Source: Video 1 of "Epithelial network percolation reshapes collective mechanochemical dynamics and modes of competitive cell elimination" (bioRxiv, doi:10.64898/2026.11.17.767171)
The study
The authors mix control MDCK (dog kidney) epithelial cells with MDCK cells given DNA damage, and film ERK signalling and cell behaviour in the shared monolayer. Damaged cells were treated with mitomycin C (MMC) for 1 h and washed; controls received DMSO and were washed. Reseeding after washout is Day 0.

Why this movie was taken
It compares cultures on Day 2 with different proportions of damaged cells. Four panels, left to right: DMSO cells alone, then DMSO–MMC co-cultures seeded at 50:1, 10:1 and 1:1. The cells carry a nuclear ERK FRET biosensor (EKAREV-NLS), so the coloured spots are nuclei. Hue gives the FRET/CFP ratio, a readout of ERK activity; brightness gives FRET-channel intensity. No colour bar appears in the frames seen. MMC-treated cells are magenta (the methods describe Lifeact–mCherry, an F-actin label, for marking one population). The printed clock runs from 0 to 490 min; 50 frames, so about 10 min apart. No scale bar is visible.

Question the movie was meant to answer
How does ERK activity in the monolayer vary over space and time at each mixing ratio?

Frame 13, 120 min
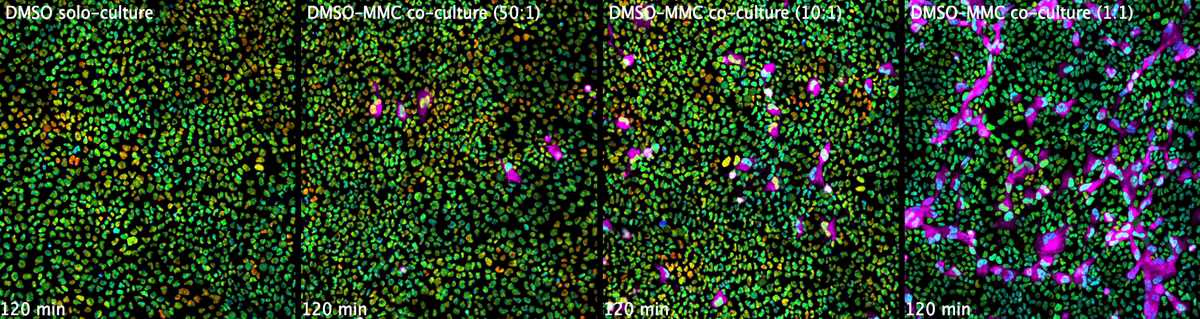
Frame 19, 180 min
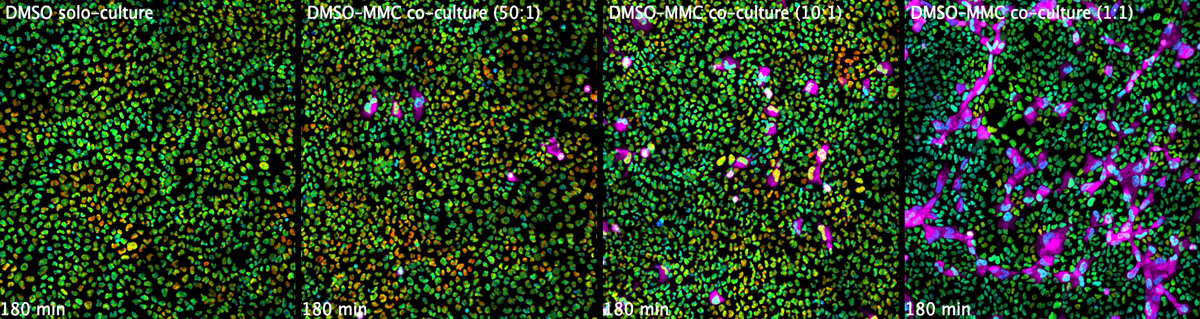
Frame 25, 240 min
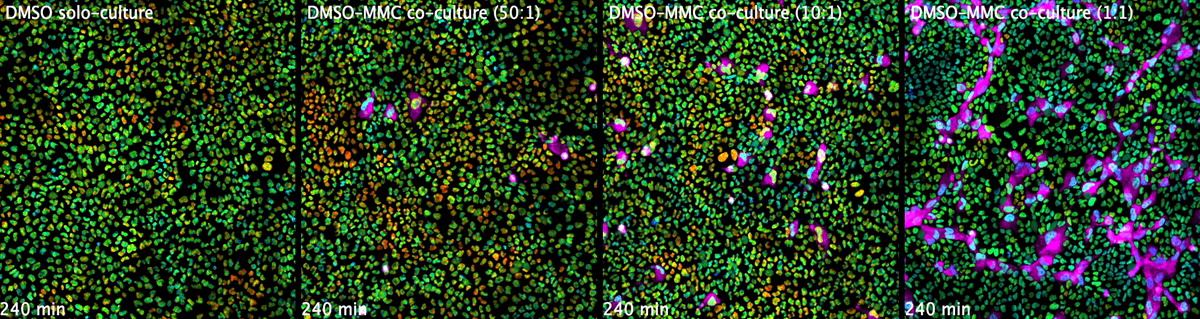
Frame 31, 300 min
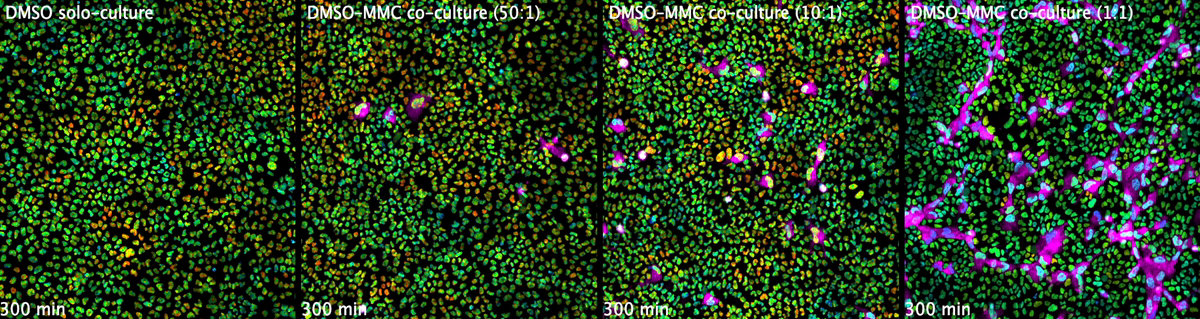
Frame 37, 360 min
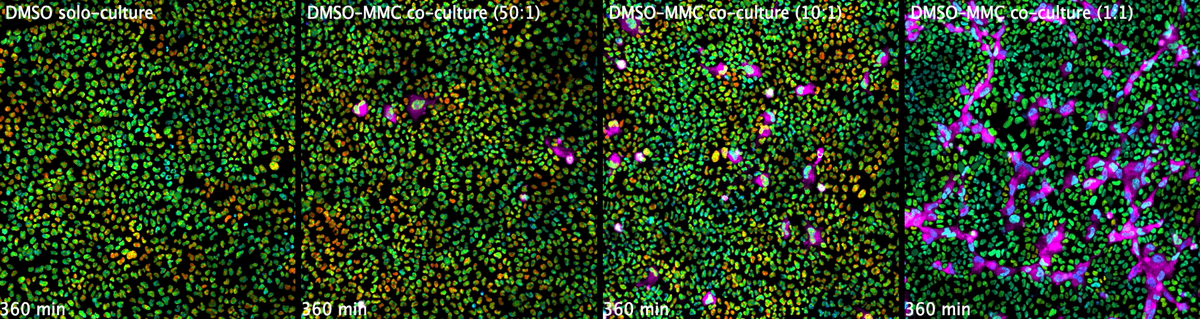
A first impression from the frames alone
Small low-ERK nuclei persist close to damaged cells while the sheet beyond keeps pulsing. Frames: a pocket of small, low-ratio nuclei sits between the central damaged pair and the lower damaged cells from about 140 min to the end, and similar low nuclei lie near the upper damaged cells early on. Active patches elsewhere often leave the pocket low. Inference: damaged cells may have a short-range quieting or compressing effect as well as pulses around them. If such pockets overlap when damaged cells are numerous, that could help produce the low ERK at 1:1. The very small bodies could also be debris or dying fragments, and mCherry overlap could lower their ratio.

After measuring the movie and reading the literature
Quiet patch near damaged cells is probably chance
One small group of healthy cells with weak growth signalling stays beside dead and damaged cells for eight hours, but only 4 of 12 such quiet patches in that sheet lie near damaged cells, as chance predicts, and sheets without damaged cells have quiet patches too.

The reader saw small, low-ERK control nuclei lingering near damaged cells at 10:1, and suggested that damaged cells quiet or squash their neighbours, which could help explain low ERK at 1:1.

Limits first: one field per mixing ratio, ratios decoded from compressed display colours, no raw channels and no replicate 10:1 ERK movie. Scatter from a dead body and mechanical compression could not be tested directly.

The lower pocket exists. Followed with the moving sheet, it is the lowest spot in the 10:1 panel and lies below the frame average in 50 of 50 frames, already at the start. Its roughly ten nuclei are slightly small, and low in all five size classes and away from the mCherry mask, so they are not mainly debris or bleed-through. The upper pocket is crossed by activity around frames 29-32.

The proposed cause fails its main tests. Counting every persistent low patch, 4 of 12 at 10:1 lie near a damaged or dead cell, against 3.4 expected from displaced masks (P=0.46). The DMSO-only sheet has 7 patches, and 8 of 9 at 50:1 are away from damaged cells. Mean ERK at 10:1 is flat with distance; a fall of 0.01 beside damaged cells would have been nearly three null SDs. Pulses near damaged cells are more frequent, not rarer, and at 1:1, where quiet zones should overlap, low nuclei are commoner away from damaged cells. Videos 3, 4 and 6 show no border dip in a coarser test.

Some measurements go the other way. The two largest 10:1 patches are both near damaged cells. Nuclei with hue above 0.40 are modestly enriched near them (p=0.047), mostly through the two pockets, though removing those after seeing them is circular. They are also enriched 9-18 pixels from white bodies, pocket included. Total persistently-low area is 11% at 10:1 against 7% in solo. Nuclei are smaller near damaged cells at 10:1 and 50:1, so local crowding stays possible, about 18%; MDCK ERK falls at high density (PMC5148048), yet size and density do not predict ratio within this field.

I conclude that ordinary patchiness is the likeliest reading (65%); a weak association cannot be excluded with 12 patches. The paper reports waves preserved at 10:1, insulation by damaged domains, and ERK rising then falling around rounding damaged cells. None of the eight figures opened plots ERK against distance to a damaged cell.

The opposite-direction hint, more pulsing near damaged cells at unchanged mean ERK, appears in 1 of 3 mixing ratios among several readouts, and needs replicates.

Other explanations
1) Short-range quieting by damaged cells (the reader's view), about 10%. For: modest enrichment of very low nuclei within 18 px and two large patches nearby. Against: patch count at chance, flat mean, pulses more frequent near at 10:1, and at 1:1 low nuclei are rarer near damaged cells (-0.17, z=-3.4).
2) Local compression around cells being eliminated, about 18%. For: nuclei are smaller near white bodies (z -2.1 to -3.2 within 18 px) and the pocket's nuclei are small (27 px patch mean); MDCK ERK falls at high density. Against: ratio-area and ratio-density correlations are about 0, most white bodies have near-normal rings, and a small-nucleus patch (26 px) also lies 47 px from any damaged cell. Needs tension or cell-area data; not testable here.
3) Debris, chroma bleed or CFP scatter from the dead body, about 7%. Against: shift in all size classes and away from the mask; other bodies lack it. Raw CFP and FRET images are needed to exclude scatter.
4) Fixed shading: against, the pocket moves about 30 px with the cells.

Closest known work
Nearest opened: PMC5148048. Same: MDCK EKAREV-NLS cells; basal ERK and stochastic pulses are suppressed at high density. Differs: whole-culture density, no damaged neighbours; here density did not predict ratio inside the field. Left as new: only the description of one persistent low patch in one 10:1 field, not an effect of damaged cells.
PMC11308913 (opened): apoptotic epithelial cells trigger radial ERK waves in neighbours. Same: neighbours of dying cells. Differs: activation, not quieting; more frequent pulses near damaged cells at 10:1 would fit this.
PMC4848481 (not opened; abstract): compaction of scrib-knockdown MDCK losers in cell competition; there the losers, not the winners, are compacted.

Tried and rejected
First script failed on an import. Size, density and brightness as covariates did not change the flat profile. A fixed-position map blurred drift, so an advected map was used. White bodies and flat magenta cells were separated; neither lowers mean ratio nearby, though low nuclei are enriched 9-18 px from white bodies. Very-low fraction favoured the reader until pockets and small bodies were removed, a circular step, so a count of all low patches against displaced masks was added; it gave chance. Pulse counts came out opposite to the claim at 10:1. Could not be run: raw-channel test for CFP scatter, unlabelled damaged cells, replicate 10:1 ERK fields.

